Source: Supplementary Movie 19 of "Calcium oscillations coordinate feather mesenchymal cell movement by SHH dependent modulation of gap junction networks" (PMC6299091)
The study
The authors culture pieces of dorsal skin from chicken embryos and examine how ion channels, gap junctions and calcium signals relate to mesenchymal cell movement while feather buds grow.

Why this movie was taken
It belongs to a set of long 3D time-lapse recordings of calcium in feather buds of Hamburger & Hamilton stage 34 skin. The file's own caption gives no details; from the order of the movies it is probably an untreated skin explant, but this is not certain. The skin carries a virus (RCAS) expressing the calcium sensor GCaMP6s (green, brighter when calcium rises) and mCherry (red, reference for expression level). Left: 3D rendering of green and red in a bounding box. Right: pseudocolor image of the GCaMP6s/mCherry ratio, blue low to red high. The frames do not label anterior and posterior. The printed clock runs from 00:00:00 to 09:08:10 (h:min:s), about 8 min per distinct frame. Scale bars 50 µm.

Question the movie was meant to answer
How does calcium in the cells of a feather bud behave in space and time over several hours?

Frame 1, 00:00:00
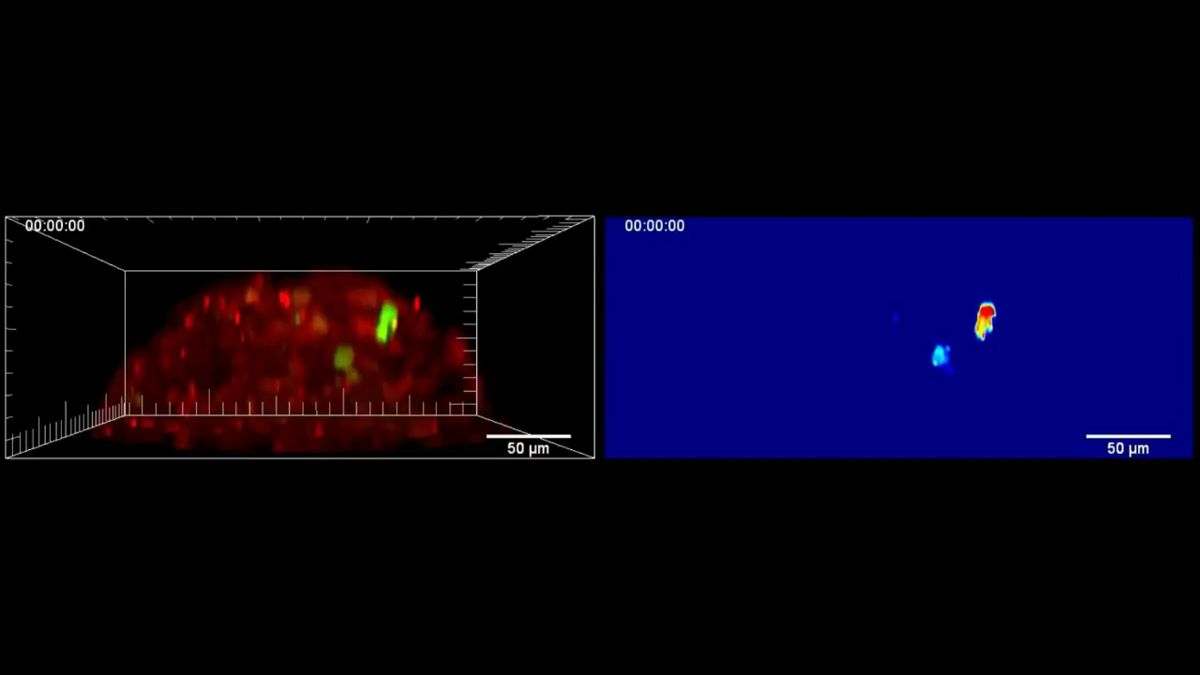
This is a young feather bud, a dome of dermal mesenchyme under a thin epithelium, rising from cultured embryonic chick skin. As a bud elongates, its mesenchymal cells rearrange and move while the epithelium stretches over them. In other tissues, calcium entering through membrane channels or released from the ER can alter actomyosin contractility and adhesion, and gap junctions can link neighbours' calcium signals. The experiment asks whether calcium in bud cells stays local, spreads or becomes coordinated over hours as the bud grows.

At the start, most of the bud is at low calcium. mCherry marks sensor-expressing cells throughout the dome and its base, yet the GCaMP6s/mCherry ratio is near its floor almost everywhere, so the silence is not simply missing sensor. Two spots on one flank are the exception: one cell or tight cluster near the surface has a very high ratio, and a second, lower in this side view, is moderately raised, with a fainter patch beside it. The view looks through the whole bud, so cells that seem central or adjacent may lie at different depths; a companion cross-section of what appears to be the same bud puts the lower spot near the bud's far edge. Their surroundings are quiet, so activity is isolated rather than a tissue-wide wave. One time point cannot separate a brief transient from sustained elevation, which could also mean a stressed or dying cell. Which flank is posterior is not marked.

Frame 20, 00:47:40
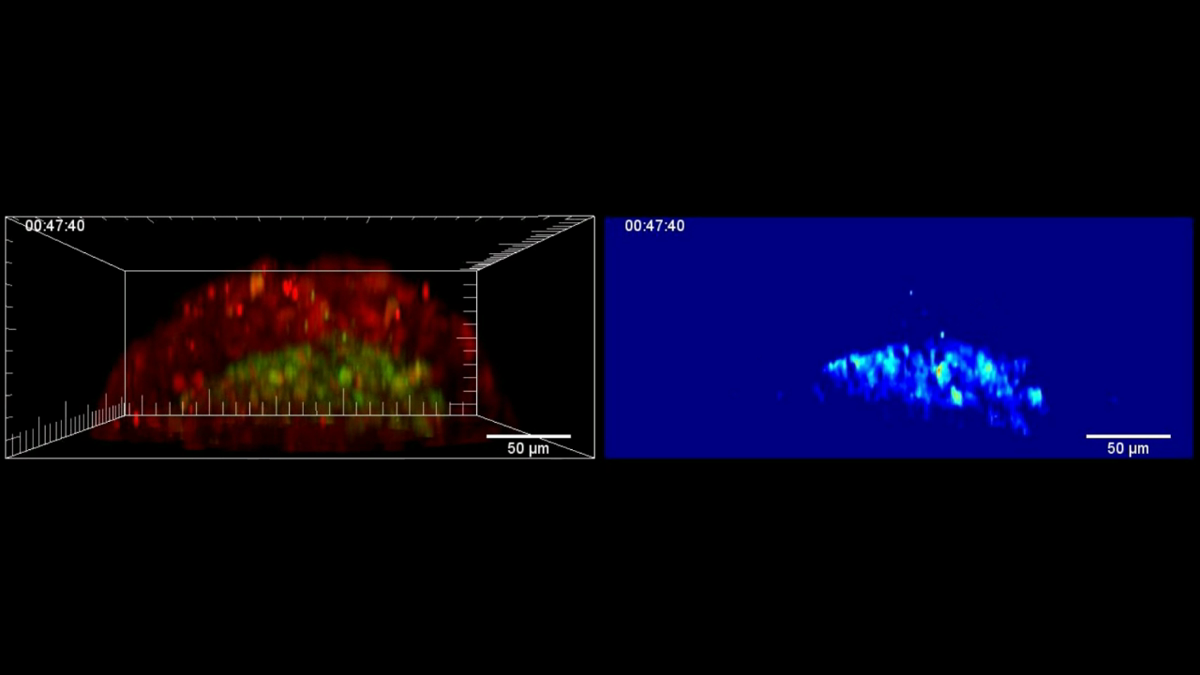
Mesenchymal cells deep in the bud have moved from near silence to a shared, moderate rise in calcium. The core began to show weak GCaMP6s at about 24 minutes. Scattered cells crossed into a visible ratio by 32 minutes, more joined by 40, and now a lens-shaped population across the lower bud is active. The cap and outer flanks stay low although they carry abundant mCherry, so the boundary probably reflects different cell states rather than missing sensor.

Recruitment is patchy, and cells within the domain still differ in level. This fits a common influence, such as a shared signal opening calcium channels or coupling through gap junctions, but neither is tested here, and 8-minute sampling would miss fast waves.

The two early spots fluctuate rather than holding a steady level. The surface one dips strongly at 16 minutes, with GCaMP6s falling while its mCherry is unchanged, returns to its full height at 24 and is almost off by 32. The lower one is gone at 8 minutes and flickers back faintly at 16. So these were repeated calcium episodes in the same cells, not one long elevation, which argues against simple irreversible damage. The surface spot faded before most of the core became active, with no visible spread from it. A small cluster between core and cap also lit up at 40 minutes and was off by 48.

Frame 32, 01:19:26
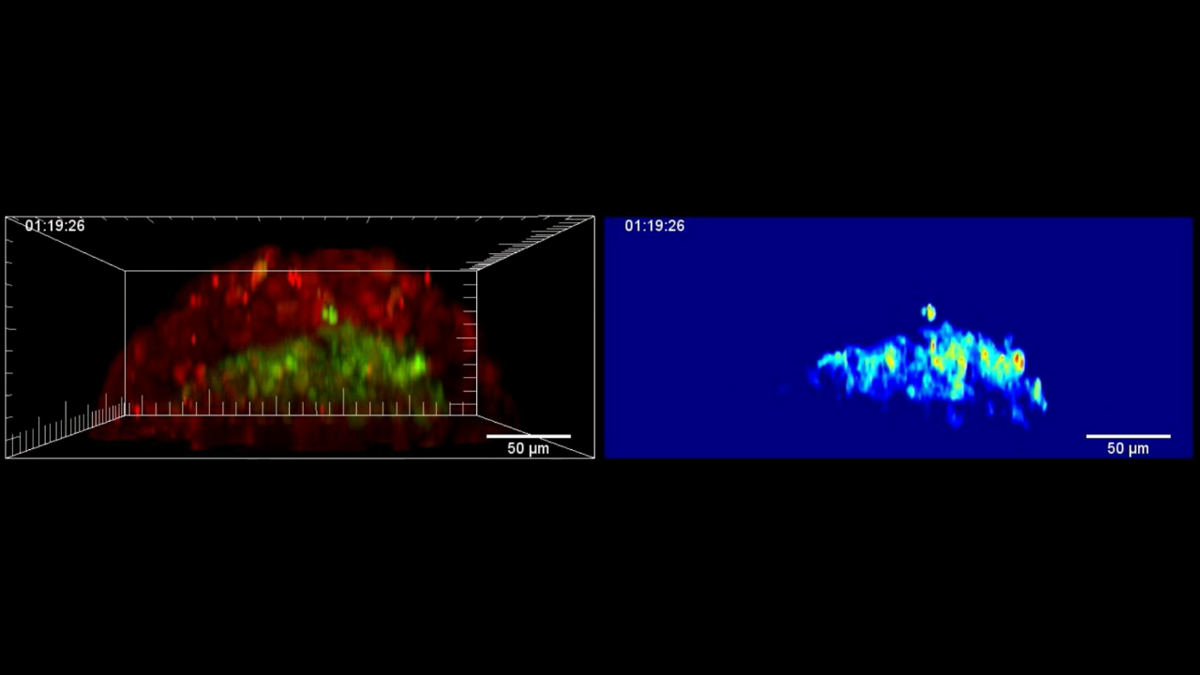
The core mesenchyme is raising its calcium further, mostly by filling in tissue it already occupied. Most of the gain comes by about 64 minutes, when the gaps between active cells fill in and the GCaMP6s/mCherry ratio climbs across the same lens-shaped domain. After that the domain as a whole roughly holds its level, while the cap and outer flanks stay low.

The bud itself is rising at the same time. mCherry-marked cells in both cap and core move up together by roughly 6-12 µm since the start, so the tissue is being carried upward as a unit. Growth from below would do this; drift of the explant would too.

Within the sustained elevation, individual cells peak at different times. Small central groups are highest at about 64 minutes and then ease, while cells at one lateral end of the domain become the strongest from 71 minutes. The peaks do not form a continuous travelling front, so cells probably share a raised baseline with their own fluctuations on top, though 8-minute sampling could hide fast spread.

The small cluster toward the cap that flashed at 40 minutes switches on again at about 71 and strengthens by 79. Its quiet surroundings suggest local activation, not an advancing boundary.

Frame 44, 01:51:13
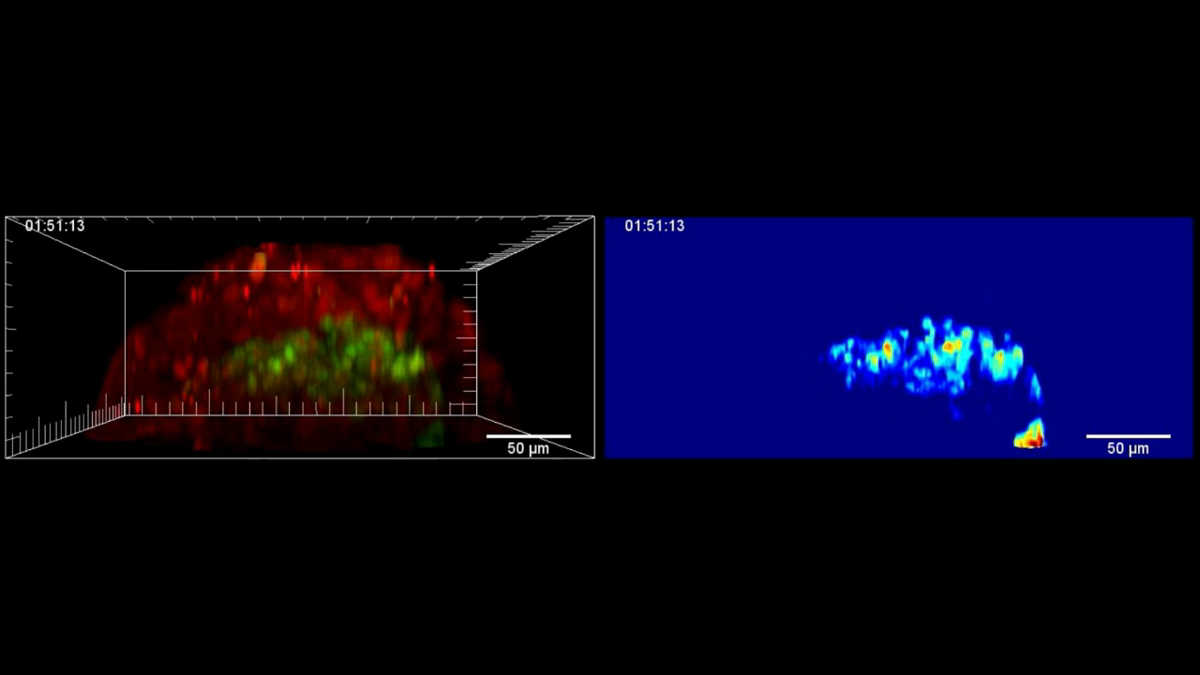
A second calcium-active group has fired at the bud's base, below one lateral end of the core and separated from it by quieter tissue. GCaMP6s appears there by about 95 minutes and peaks at 103, so the onset is a real calcium rise. By 111 minutes GCaMP6s has more than halved although the ratio reads highest, which probably reflects the dim mCherry at the base; calcium is already falling. The group meets the edge of the imaged volume, so its full extent is unknown.

Flank cells between core and base are active from about 56 to 87 minutes, before the basal group appears. This could be a relayed signal, but the gap makes independent activation equally plausible.

Meanwhile the core eases: gaps reopen, its lower margin weakens and one end retracts. A small group that looks central stays high from 87 minutes onward, but a companion cross-section of what appears to be the same bud places it roughly 10 µm outside the active core, toward the far edge. It is therefore probably a separate cell or cluster seen through the core, with its own long-lived signal. The cluster toward the cap is gone by 103 minutes, having lasted roughly 25 to 30 minutes without recruiting the cap.

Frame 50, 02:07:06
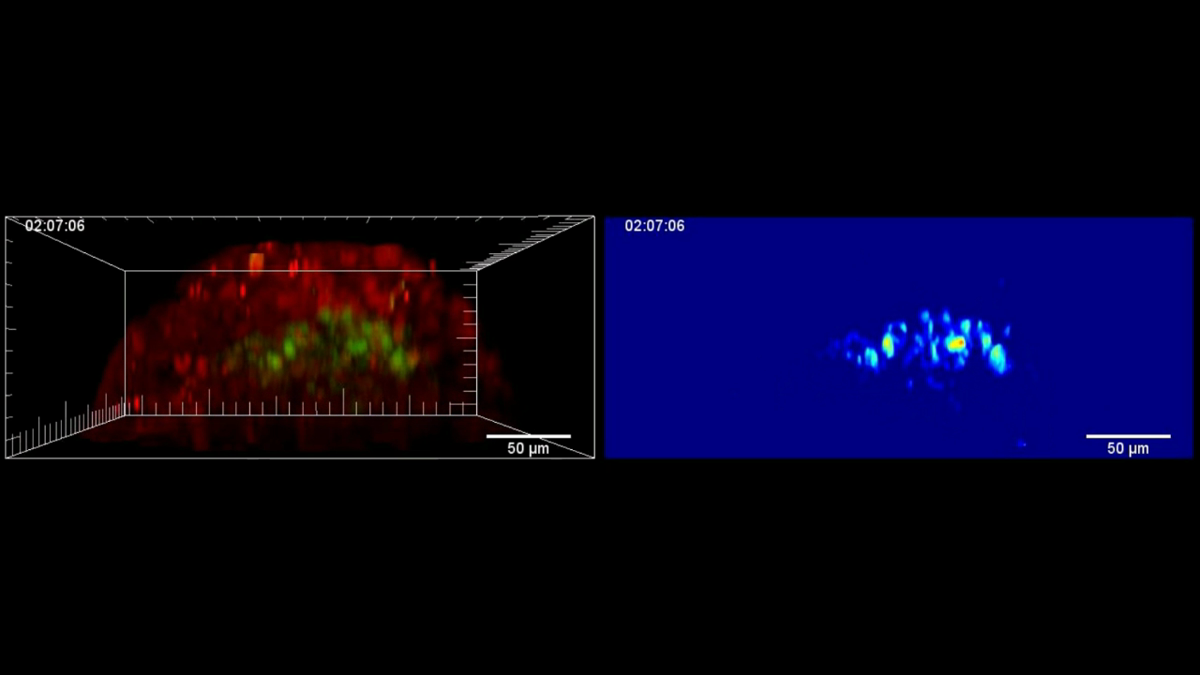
The core mesenchyme is letting its shared calcium rise subside, and the basal group has switched off. Basal GCaMP6s, already falling at 111 minutes, is gone by 119 while mCherry across the base holds, so calcium really fell. Their episode lasted about 15 to 25 minutes. The flank cells fade more slowly, nearly to the floor by 127 minutes.

The core declines gradually, most strongly along its lower margin and lateral ends, leaving separate active cells or small clusters. A companion cross-section shows the middle of the domain emptying before its rim. Core mCherry drops far less than GCaMP6s over these steps, which argues against sensor loss. GCaMP6s still glows dimly across much of the lens, so some cells that look silent in the ratio may only have dropped below its display floor.

The bud has kept rising, some 10-15 µm or more since the start, and the top of its cap is reaching the ceiling of the imaged volume, so further outgrowth at the tip will not be seen.

The small group that appears central remains high after about 40 minutes. As it probably lies outside the core, its persistence shows that a cell near the bud's edge can hold its own calcium high, perhaps by sustained channel entry or store release, independently of the fading core.

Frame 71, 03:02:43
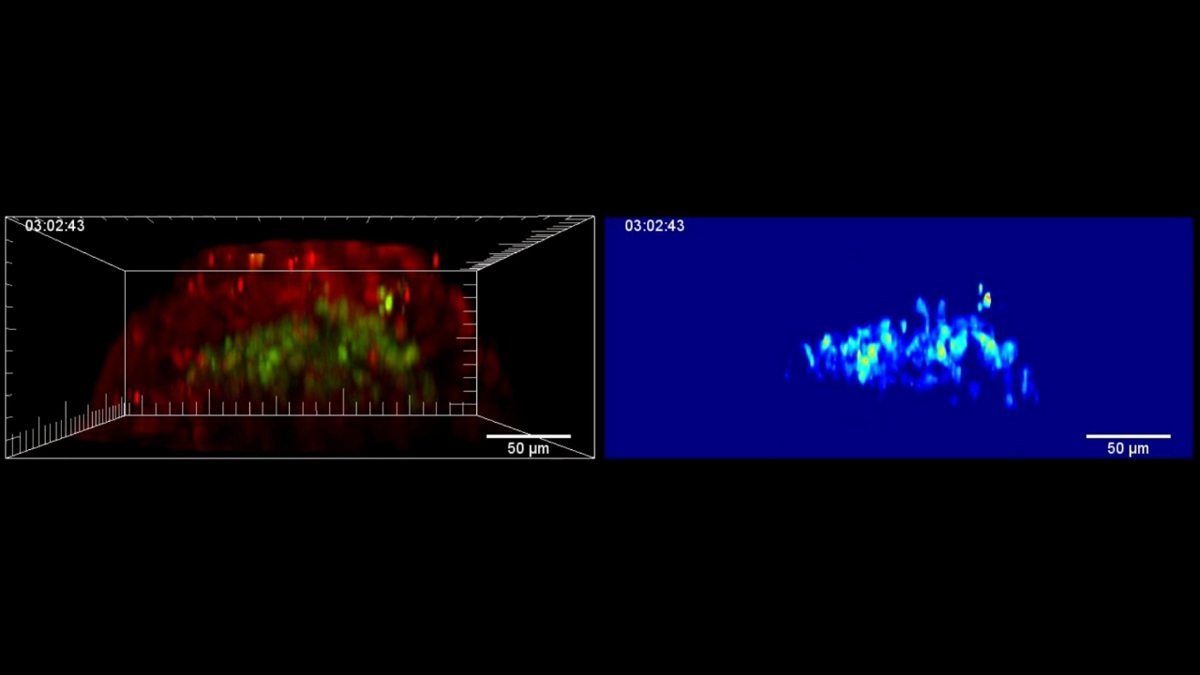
The core mesenchyme has begun a second shared calcium rise in largely the same domain, so the earlier decline was a trough rather than the end of its activity. The ratio bottoms out at about 135 to 143 minutes, recovers slightly by 151, then climbs clearly from 159 to 183. GCaMP6s brightens too while mCherry stays similar, so calcium really rose. Two broad rises roughly two hours apart hint at a slow oscillation, but two do not establish a rhythm.

Some cells stay active through the trough, and neighbours fill in around them before the retracted lateral end reactivates. These cells may seed recruitment through gap junctions, or simply have the lowest threshold for a common drive. The apparently central peak that lay outside the core is lost by 135 minutes. The strong central spot that appears at 151 is probably a different cell, because the earlier one stays silent then in the companion cross-section.

At the base under the retracted end, a small cell or cluster fires at 167 minutes only, while the core above that end is still weak. Basal cells can therefore fire without a strongly active core above them.

A small cluster toward the cap is visible from about 135 minutes and strongest at 183, while the surrounding cap stays quiet.

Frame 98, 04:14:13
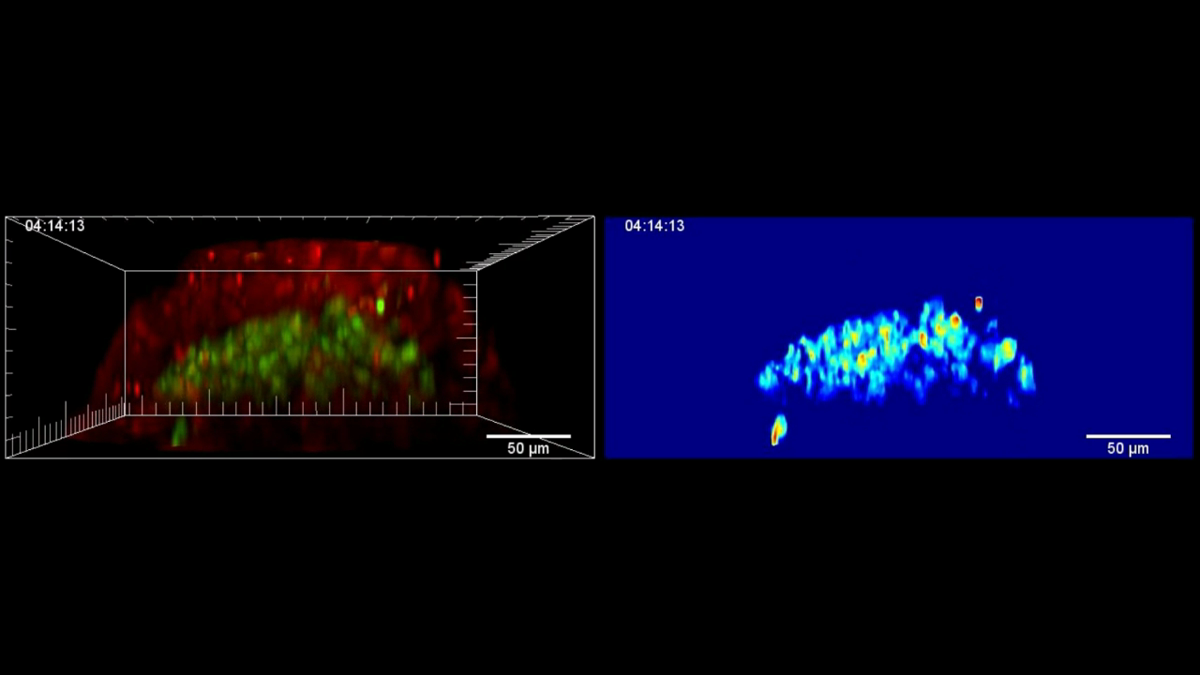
The core mesenchyme's second calcium rise becomes fuller and extends toward one lateral end. Gaps between active cells fill mainly by about 214 minutes. At that end, cells farther out appear faintly, then strengthen, advancing the active edge by roughly 25-30 µm in 70 minutes, or about 0.4 µm per minute. Intercellular calcium waves elsewhere travel at about 1 to 50 µm per second (PMC12153901), so cells are probably crossing a threshold in turn. Cell movement is an unlikely explanation, because mCherry landmarks on this flank shift upward but hardly sideways. GCaMP6s itself spreads and brightens there, so slight mCherry dimming cannot explain the change.

Individual cells peak briefly on this raised baseline, while several near the centre stay high. A basal group beneath the extending end, quiet at 238 minutes, is weak by 246 and strong by 254. The same place fired alone at 167 minutes, before the core above it was strongly active, and a nearly silent gap remains now. Basal firing therefore does not need to follow the core, which weakens a simple relay and favours independent episodes or a shared drive.

The small cluster toward the cap has stayed active for about two hours without recruiting the cap. This is sustained local elevation, possibly from a distinct or stressed cell.

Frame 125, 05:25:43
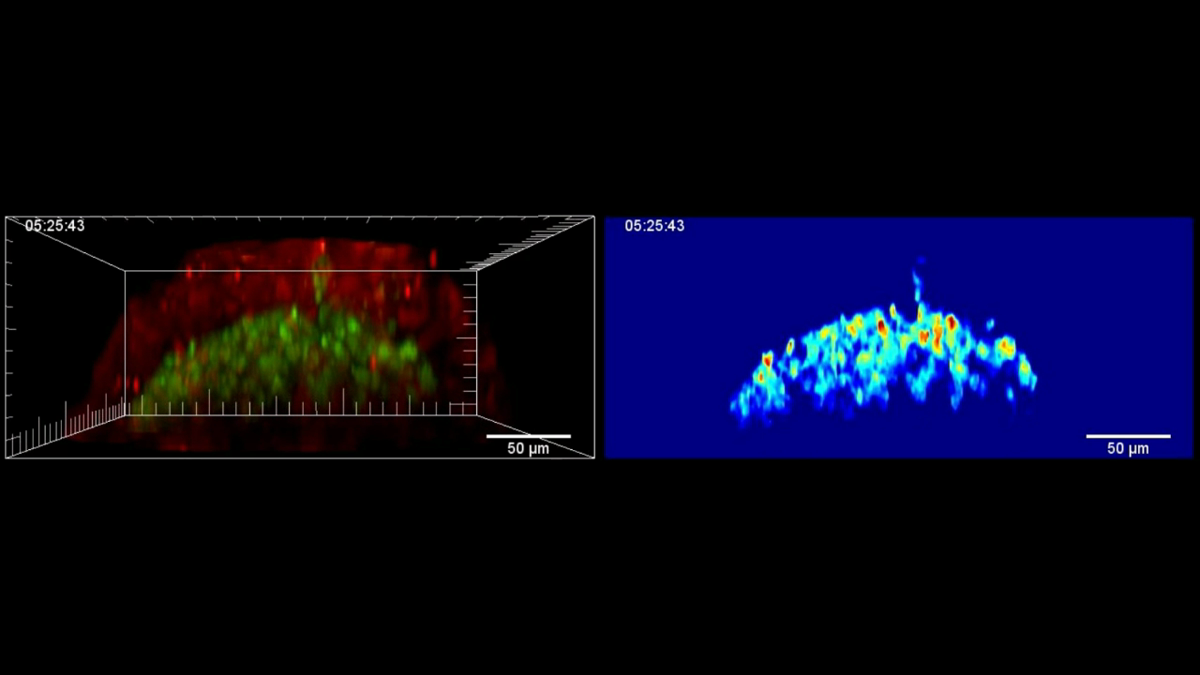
The core mesenchyme sustains its second calcium rise and recruits more tissue down one flank toward the base. Cells there are faint by 278 minutes and clearly stronger by 326, when a few behind the edge peak. The edge has moved another 20-25 µm or so, still far too slowly for a typical intercellular wave, and GCaMP6s itself brightens there. The basal group fades by 262 minutes and is gone by 278. It fired before the nearly silent gap above it became active, so simple cell-to-cell relay across that gap looks less likely than a shared drive acting on cells with different thresholds.

A narrow column reaching about 30 µm into the quiet cap appears by 278 minutes and persists. It could be an elongated cell or a chain of coupled cells. The older cluster near the cap largely switches off by 262, reappears with neighbours at 278, then goes quiet.

This rise has outlasted the first, which weakens the earlier hint of a regular two-hour oscillation.

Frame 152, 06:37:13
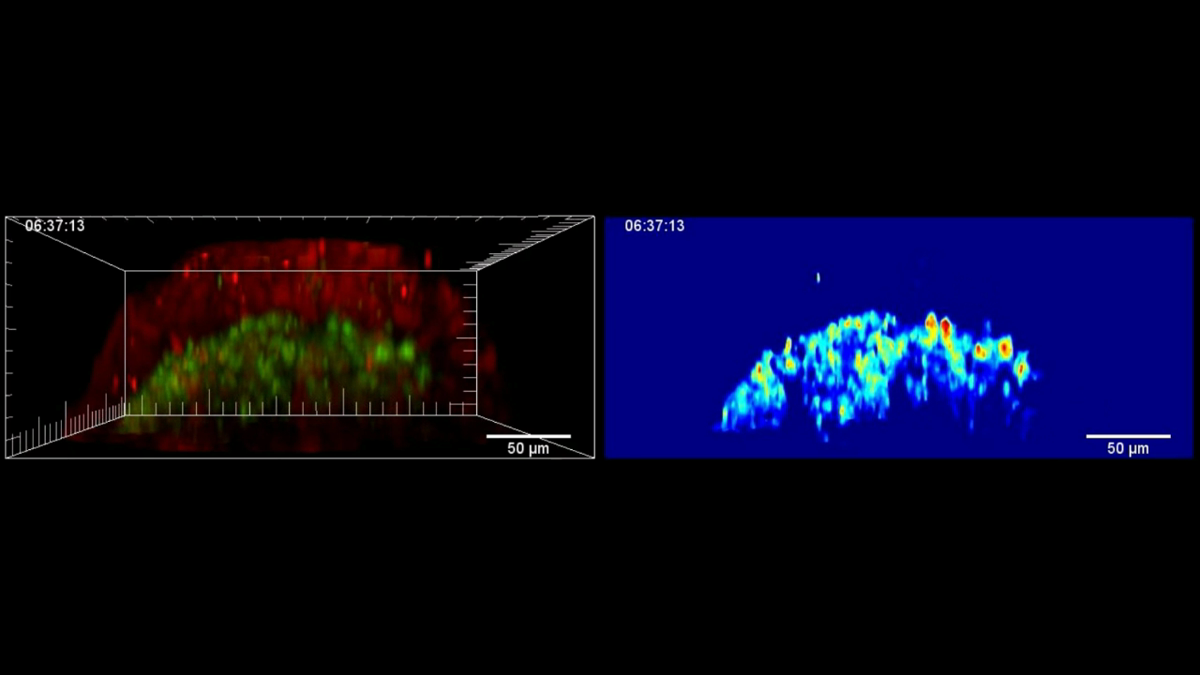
The core mesenchyme's second calcium rise is persisting but becoming uneven. Central cells deeper toward the base gain ratio, several peaking around 373 minutes, and activity reaches about 10 µm lower by 397. The flat lower edge of the active zone at times suggests the imaged volume ends there, so the true depth is unknown. Toward the opposite flank, the lower cells fade and gaps widen, leaving a few strong cells along the domain's upper margin. These opposite changes under the same shared rise fit local differences in channel entry, store release or coupling.

In the cap, one isolated cell or tight cluster switches on strongly within one step by about 350 minutes, remains high to 389 and is off by 397. Its bright GCaMP6s confirms a real rise lasting at least 40 minutes, and its surroundings stay silent, so strong calcium here does not automatically spread. The narrow column stays weakly active to 381 and is gone by 389, so it too was temporary, though it lasted about 100 minutes. A patch at the far basal flank appears at 342 and 350 only, much briefer than the cap event. A tiny spot high in the cap appears at 381.

